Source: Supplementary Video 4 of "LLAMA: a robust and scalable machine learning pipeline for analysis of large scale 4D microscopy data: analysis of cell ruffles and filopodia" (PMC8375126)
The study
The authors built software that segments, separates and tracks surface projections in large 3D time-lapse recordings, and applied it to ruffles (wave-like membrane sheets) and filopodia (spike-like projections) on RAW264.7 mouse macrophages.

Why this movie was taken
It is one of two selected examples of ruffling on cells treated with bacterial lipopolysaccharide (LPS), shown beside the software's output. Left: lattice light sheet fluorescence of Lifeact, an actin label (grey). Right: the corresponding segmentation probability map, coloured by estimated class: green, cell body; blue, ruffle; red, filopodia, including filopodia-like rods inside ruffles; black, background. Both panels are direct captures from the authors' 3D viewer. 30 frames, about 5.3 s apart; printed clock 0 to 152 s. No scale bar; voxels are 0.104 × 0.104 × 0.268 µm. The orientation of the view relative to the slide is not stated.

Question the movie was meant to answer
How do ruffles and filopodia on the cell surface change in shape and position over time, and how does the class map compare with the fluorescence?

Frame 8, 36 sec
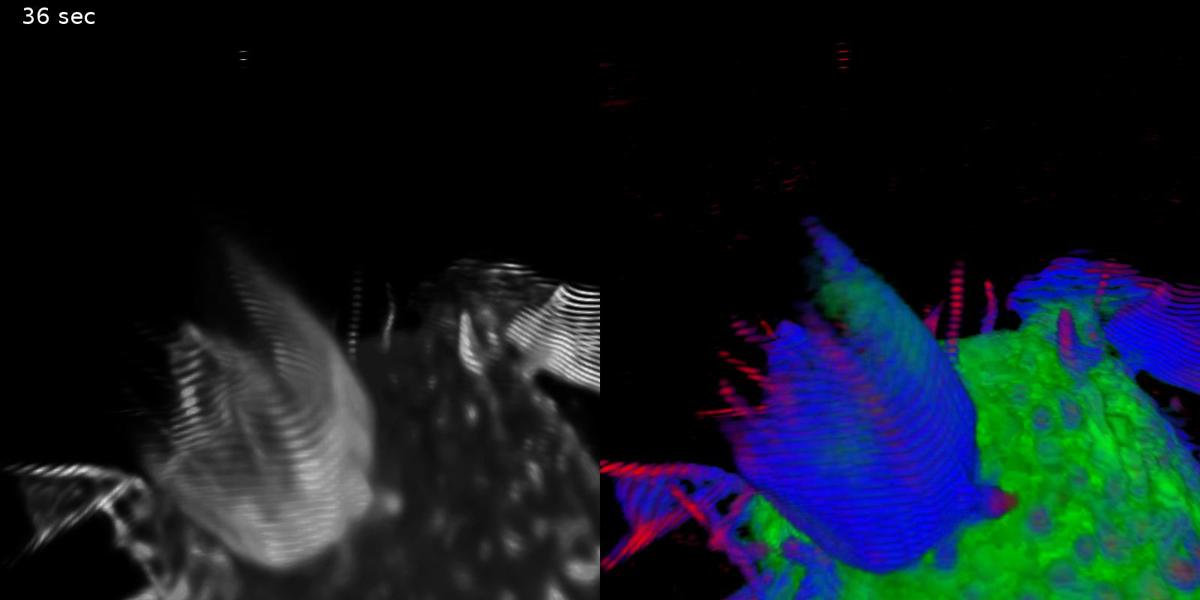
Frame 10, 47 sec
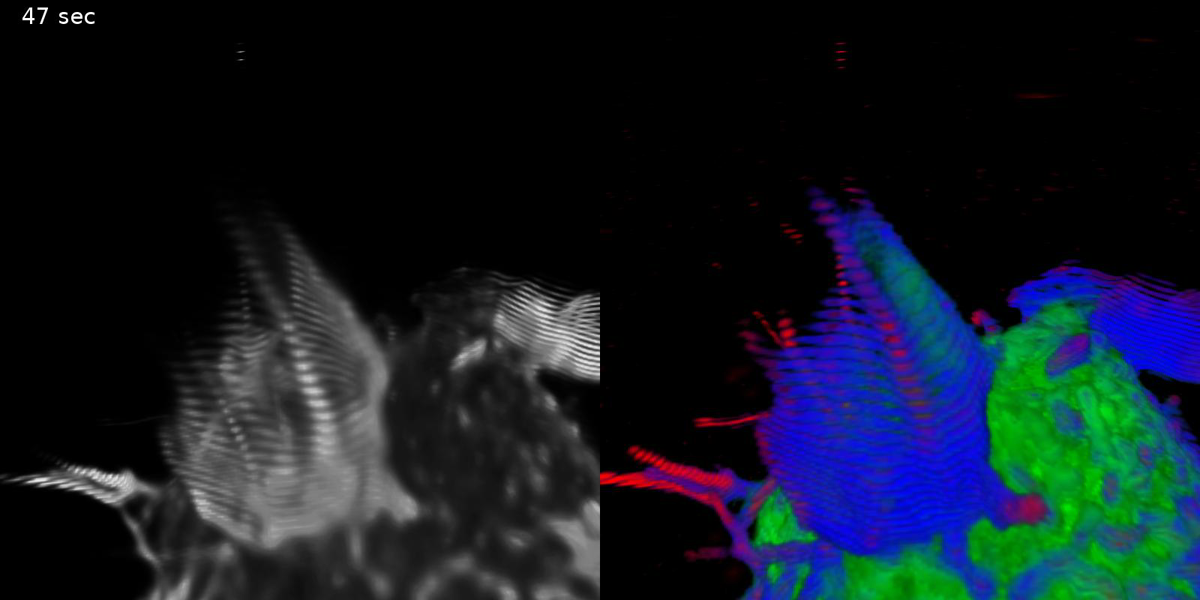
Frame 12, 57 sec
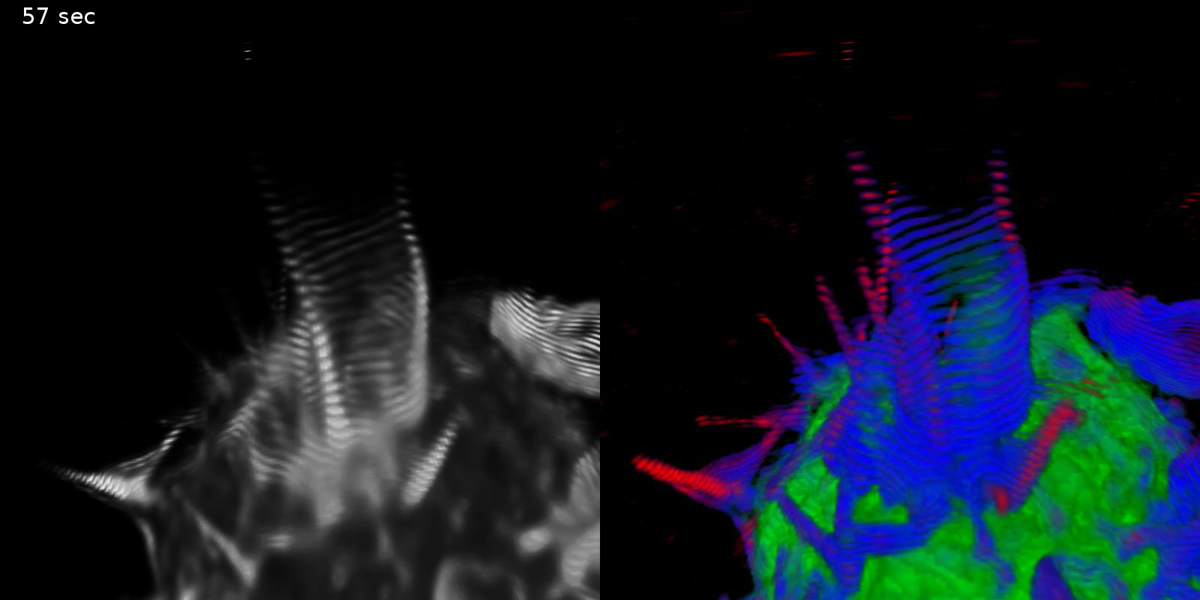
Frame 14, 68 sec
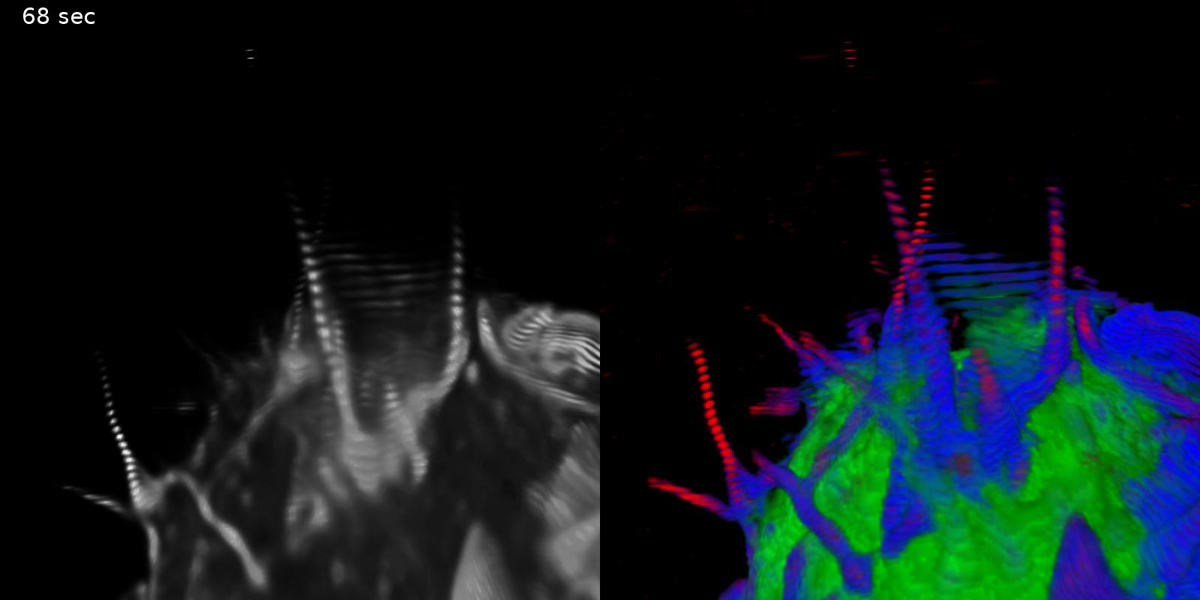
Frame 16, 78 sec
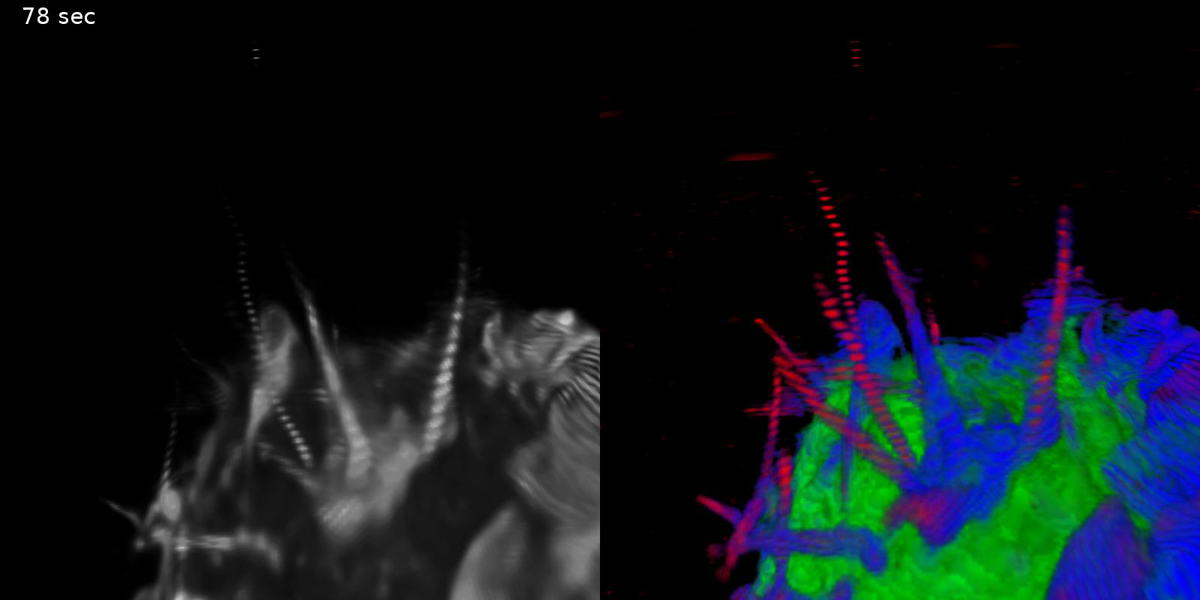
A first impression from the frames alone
Tent-pole-like ruffle opens and is dismantled instead of closing: an apparently abortive cup. Seen: a cup-like hollow forms by 36 s. The sheet then pleats into two Lifeact-rich ribs, and their tips move apart while the web between them thins and disappears, with no visible closure. Established: in LPS-activated RAW264.7 cells, tent-pole ruffles have been reported to twist and constrict the membrane between them into macropinosomes. Inference: this may be a failed attempt, or a ruffle type that never commits to uptake. The movie could then show what separates failure from success, for example splaying rather than converging ribs.

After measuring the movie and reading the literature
Ruffle poles spread, then one sweeps across
In one ruffle on one LPS-treated macrophage, two actin poles spread apart as the sheet between them sank, and just after the flagged frames one pole swept across and a compact actin lump stayed at the base; this resembles the authors' usual "collapse then twist", but whether the cell took up fluid cannot be told.

First, what cannot be tested: this movie has no fluid dye or membrane marker and gives one view, so whether this ruffle took up fluid is unknown. Everything below concerns one ruffle on one cell.

The ruffle is a tall actin sheet that hollows by 36 s and then develops two bright ribs, the "tent poles" known from LPS-treated RAW264.7 cells. The first reader saw the poles move apart while the web between them went, and suggested a cup that failed.

The moving apart is real, at least at the start. On one image row the ribs go from 45 px apart in frame 10 to 162 px in frame 15, about 0.8 to 2.8 um with the visible voxel blocks as a scale. The fine stripes in the web are optical slices, so their slope shows how far it recedes in depth. That slope changes, so the web turns and some widening is projection. After correction, the rise between frames 10 and 12 remains at all four view elevations tried, but at 15 and 20 degrees the width falls after frame 12. The web dims early and then its upper edge sinks down the poles until it is gone at frame 16.

The interpretation is unsupported mainly because the flagged window ends at frame 16. In the next five frames the right pole swings from about 10 degrees right of vertical to nearly horizontal on the left (the last three angles are rough). The base gathers into a compact actin-rich lump that stays to the end while shrinking from about 2 to 1 um. The source paper reports a similar order: in 9 of 10 sampled ruffles the pole pair twisted rapidly during or after collapse of the connecting ruffle, which the authors regard as canonical and a key closure mechanism. In three other movies, judged by eye, poles converge or swing and a bright base is left; none clearly shows the opening.

Several results go against the ordinary reading. Only one pole is seen to sweep; the left one bends into an arch. No hollow vesicle is resolved in the lump (core/rim at least 1), although a dark slit appears at frame 21 and the hollow test was not proved on a known macropinosome. An abortive cup therefore keeps about 30%. It would not be new in kind: failed macrophage cups are published, with a Rab10 marker for them.

What is left is a brief opening before the sweep, seen once. The original tent-pole paper could not be opened. The test is pole tracking in raw stacks with a fluid dye.

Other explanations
(1) Abortive cup: the hollow seen at 36 s is lost with no uptake. About 30%. For: poles open before the sweep, only one pole sweeps, no vesicle ring resolved, lump shrinks, and cup failure is common in macrophages. Against: lack of a ring in a single-view actin projection is no test; the sweep and compact base fit what the authors associate with closure. Deciding test (fluid dye, PI3P/PIP3 probe) not available. (2) The splay is only projection. About 10% for all of it, but near even for frames 12-15. For: stripe slope changes by about 30 deg; at 15 and 20 deg elevation width falls after frame 12. Against: width rises from frame 10 to 12 at 4 of 4 elevations. (3) Drift, bleaching or splice makes the web vanish: under 3%. The poles stay bright while the web edge sinks step by step, with no repeated frames. (4) The lump is a compacted ruffle base or actin patch and not a closed organelle: about 50%, compatible with either main reading.

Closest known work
Nearest paper opened: PMC8375126 itself: same cells and movie set, collapse followed by pole twisting in 9 of 10 sampled ruffles; it gives no opening phase and no uptake outcome in the passages read. What is left as new: only the brief pole opening before the sweep, in 1 event. PMC11507850 (review, passages opened): tent poles converge, cross and twist, giving veil collapse and a macropinosome; no splay stage in those passages. PMC8355319 (passages opened): lattice light sheet of macrophage macropinocytosis; sees tent-poles in RAW264.7 but not in BMDM and calls them dispensable; describes ruffles that seem to close and then retract under PI3K inhibition; differs in cause and label. PMC8203412 (passages opened): many macropinocytic cups in macrophages disappear without forming macropinosomes under normal conditions, about 70% after photoactivated Rac1 is switched off; Rab10 marks the collapsing ones. So cup failure in RAW cells, and a marker separating it from success, are already published; rib splay is not the criterion there. Not opened: Condon et al. 2018 J Cell Biol, the original tent-pole paper (id tried is not in the open collection; a check: search did not find it), known only through the papers above.

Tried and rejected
Core/rim intensity of the lump as a vesicle test: always >=1, i.e. against a hollow vesicle, but not shown to detect a known macropinosome, so it does not count as a negative. True 3D tracking: not possible from one view; replaced by slice-stripe correction over 15-45 deg, which removed the widening after frame 12 at 15 and 20 deg. Class-map PCA of the right pole after frame 21: neighbouring rods dominate (frame 22 flips to +87 deg, frame 23 elongation 1.1). Pole separation at other rows after web loss: peaks could not be assigned to the same poles reliably. Lump area in frames 24-25: contaminated. Stripe period along the poles (12.6-15.3 px): only a rough guide to view elevation. Other movies were compared by eye, with no measurement.

